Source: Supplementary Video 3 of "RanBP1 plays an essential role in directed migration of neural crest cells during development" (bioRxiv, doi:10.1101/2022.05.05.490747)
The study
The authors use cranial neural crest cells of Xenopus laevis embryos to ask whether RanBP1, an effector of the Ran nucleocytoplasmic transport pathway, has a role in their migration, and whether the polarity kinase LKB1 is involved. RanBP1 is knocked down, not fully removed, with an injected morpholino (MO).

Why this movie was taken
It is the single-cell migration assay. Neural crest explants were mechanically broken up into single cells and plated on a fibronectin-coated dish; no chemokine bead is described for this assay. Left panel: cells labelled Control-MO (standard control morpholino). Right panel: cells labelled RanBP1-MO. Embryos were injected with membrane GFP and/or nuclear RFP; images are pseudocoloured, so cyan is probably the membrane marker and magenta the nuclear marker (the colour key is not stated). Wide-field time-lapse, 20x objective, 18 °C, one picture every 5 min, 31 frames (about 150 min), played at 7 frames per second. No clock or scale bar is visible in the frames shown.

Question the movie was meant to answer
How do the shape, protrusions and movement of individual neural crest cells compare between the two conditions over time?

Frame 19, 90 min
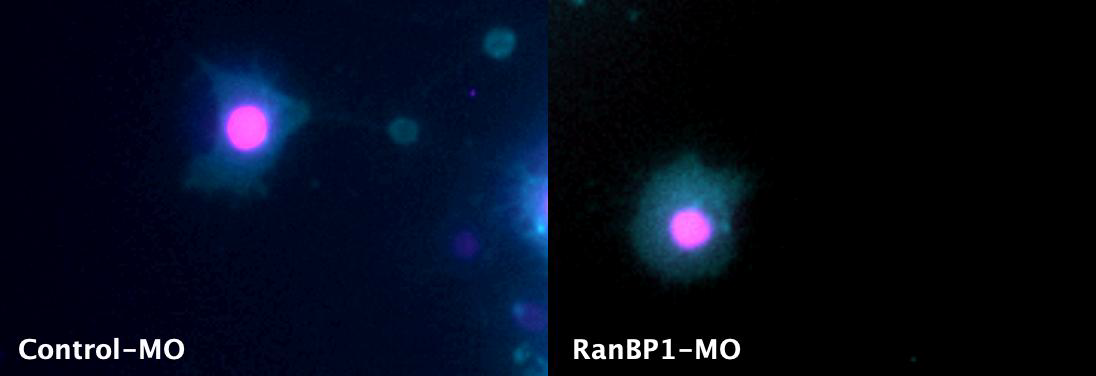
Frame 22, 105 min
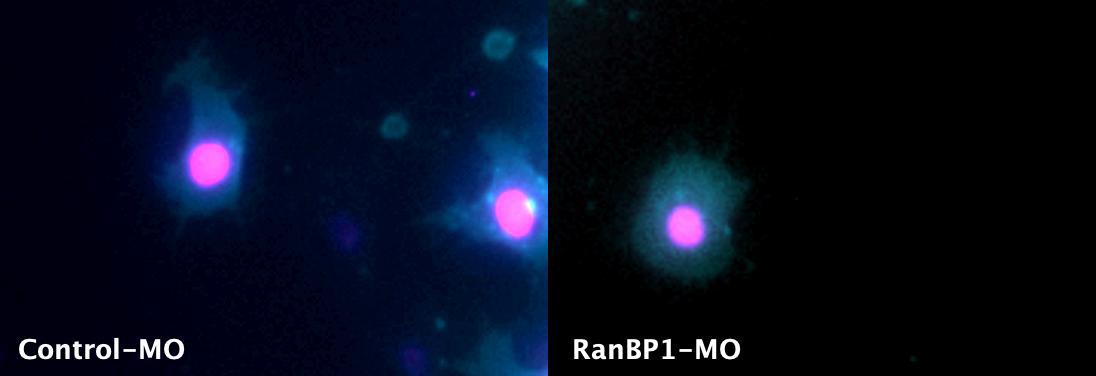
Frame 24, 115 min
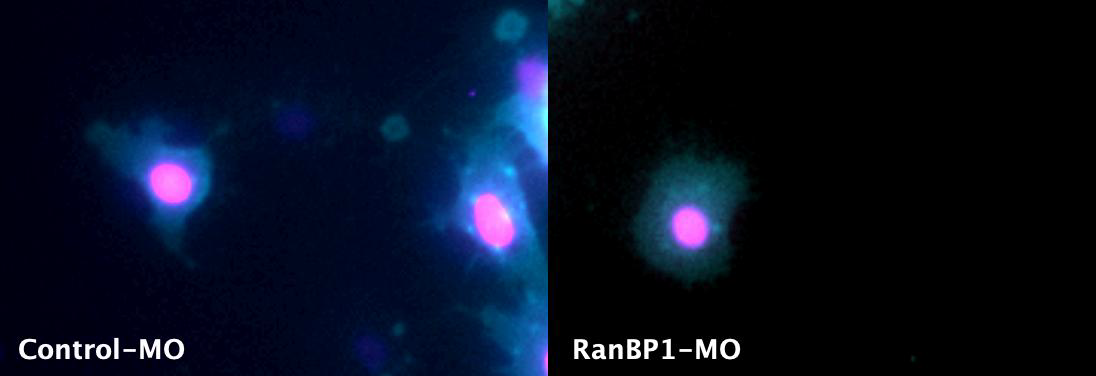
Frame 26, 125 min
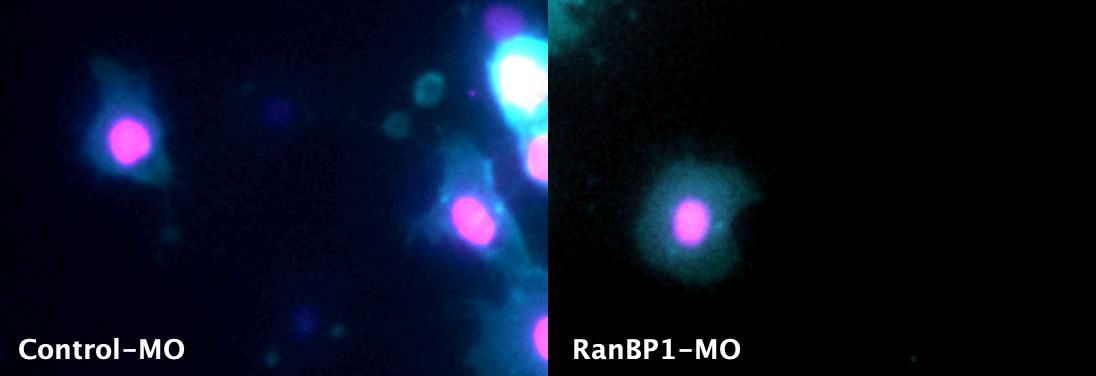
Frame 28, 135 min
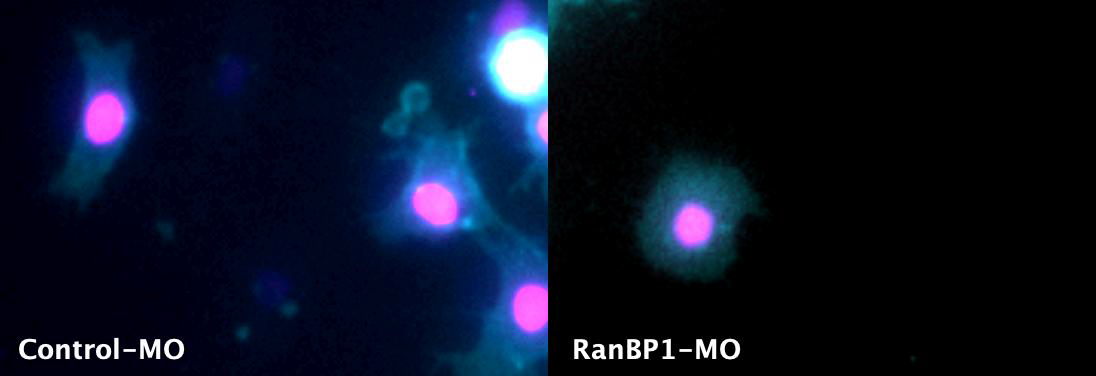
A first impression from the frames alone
Nearly invisible cells may migrate through the control field. Seen: one faint nuclear-marker patch enters at about 85 min, moves over one nuclear diameter per 5 min until 100, then curves and ends within about two nuclear diameters of the first control nucleus. A second takes a different, curved path from 90 min, and small membrane specks travel near it later. The notes mention neither. Their separate curved paths argue against shared stage drift or uniform flow. Inference: they are weakly or mosaically labelled crest cells, possible because embryos received membrane GFP and/or nuclear RFP. If so, the first control cell is not alone, and unseen contacts could affect its late turns and elongation. The early pace would also exceed that cell's mean.

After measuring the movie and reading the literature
Two barely labelled cells share the control field
Two faint moving smudges beside the bright control cell are very probably real, spread, crawling cells that carry very little fluorescent label, so the bright cell is not as alone as the movie suggests.

First, what cannot be tested: there is no transmitted light, focus series, raw data or crest marker, so attachment and cell identity are inferred.

In the control half of this movie a bright neural crest cell appears to wander alone until other bright cells arrive. Brightening shows two further objects crossing the field from about 85-90 min. Both were tracked in all 13 frames from 90 min, with cores 5-25 grey levels above background in red and about 40 in blue. They are not drift: a fixed speck stays put to about 1 px in the unobscured frames, and the two follow different paths, averaging 36 and 28 px per 5 min against 20 for the bright cell. The second object's steps do resemble the bright cell's (correlation 0.75 in y), which is unexplained and may be chance.

They are best read as cells. A faint, irregular body surrounds each core in the membrane channel and changes shape. With bright-cell glare modelled, its signal beats all of about 150 control places in the same frame in 7 of 11 frames for the first and 10 of 11 for the second. An earlier, cruder test was inconclusive for the first. The strongest support is Movie S2: its control panel has up to three dim cells at once, with obvious lamellae, bordering or leaving the explant beside bright ones. Movie S1's control panel showed none in four frames, and three hits in its morphant panel are unverified, so the appearance repeats in one of two movies.

The ordinary cause is uneven labelling. Tracer mRNA went into two of eight blastomeres, so explants could hold cells with little label. This cause is inferred. Low signal in both markers fits low dose; a small, fast non-crest contaminant is not excluded.

The first reader was right that the bright cell is not alone, but only one of the two comes near: 114 px between nuclei at 110 min and 70 px at 150 min. The other stays beyond 220 px. At 110-120 min the bright cell turns about 117 degrees and the dim cell slows from 57 to 8 px per step. This resembles contact inhibition of locomotion, known for this cell type, but the bright cell turned as sharply earlier with no dim cell in view, no contact is resolved, and one encounter cannot decide it.

The passages and figures examined (1, 5, 6, 7) do not mention these cells. The point is a caution about this one field: 'single cell' means single bright cell. It does not undermine the knockdown comparison: the one morphant cell shown moves 4.4 px per step. Hidden neighbours cannot be excluded there, since about 80% of that panel is clipped to black at the end. Interest is low: real, but ordinary labelling.

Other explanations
1) Floating or rolling debris or dead-cell fragments, about 6%. For: small, blurred, satellite specks. Against: membrane body with changing outline, separate persistent paths, fixed speck.
2) Out-of-focus bright cells above the dish, about 3%. Against: compact cores that stay dim for an hour and never come into focus.
3) Optical ghost or display artefact, under 1%. Against: A's steps correlate -0.24 and -0.23 with the first cell's. B's correlate 0.48 and 0.75, which counts against independence; over 12 steps it may be chance, and the speck argues against stage motion.
4) Attached non-crest cell (for example mesodermal or early myeloid), about 12%. For: smaller apparent nuclei, faster than the bright cell. In Movie S2 the dimmest free nuclei are also 7-10 px at half maximum against about 10-12. Against: dim cells leave the explant among bright ones; clipping and saturation bias size this way. No marker.

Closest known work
Nearest opened: PMC3877381 (passages), a collision assay with dissociated Xenopus cranial crest on fibronectin; wild-type single cells change direction after contact. Same: cell type, substrate, and why a hidden neighbour could matter. Differs: follows visible cells.
PMC5988567 (opened, passages): labelled colliding Xenopus crest cells, protrusion collapse, separation. Differs: both partners visible.
PMC3773336 and PMC4552721 (not opened; openings only): contact-inhibition method and mechanism.
Searches on mosaic or unlabelled cells showed no paper on hidden weakly labelled neighbours in this assay. What is left as new is only that this published control field holds 2 such cells; uneven inheritance of injected mRNA is established knowledge.

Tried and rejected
Stage drift (fixed speck). Common flow (B and first cell correlate 0.75 in y, unexplained). Same-place membrane test for A: inconclusive, replaced by the same-frame test, which is positive in 7 of 11 frames. Contact-triggered turning: equally large earlier turns, n = 1, no resolved contact. Nuclear size as evidence for another cell type: biased by clipping and saturation. Dim cells in the main RanBP1 panel: clipping makes absence uninformative. Dim cells in Movie S1: control 0 of 4 frames; RanBP1 hits unverified. Myeloid contaminant: general papers only, not opened.

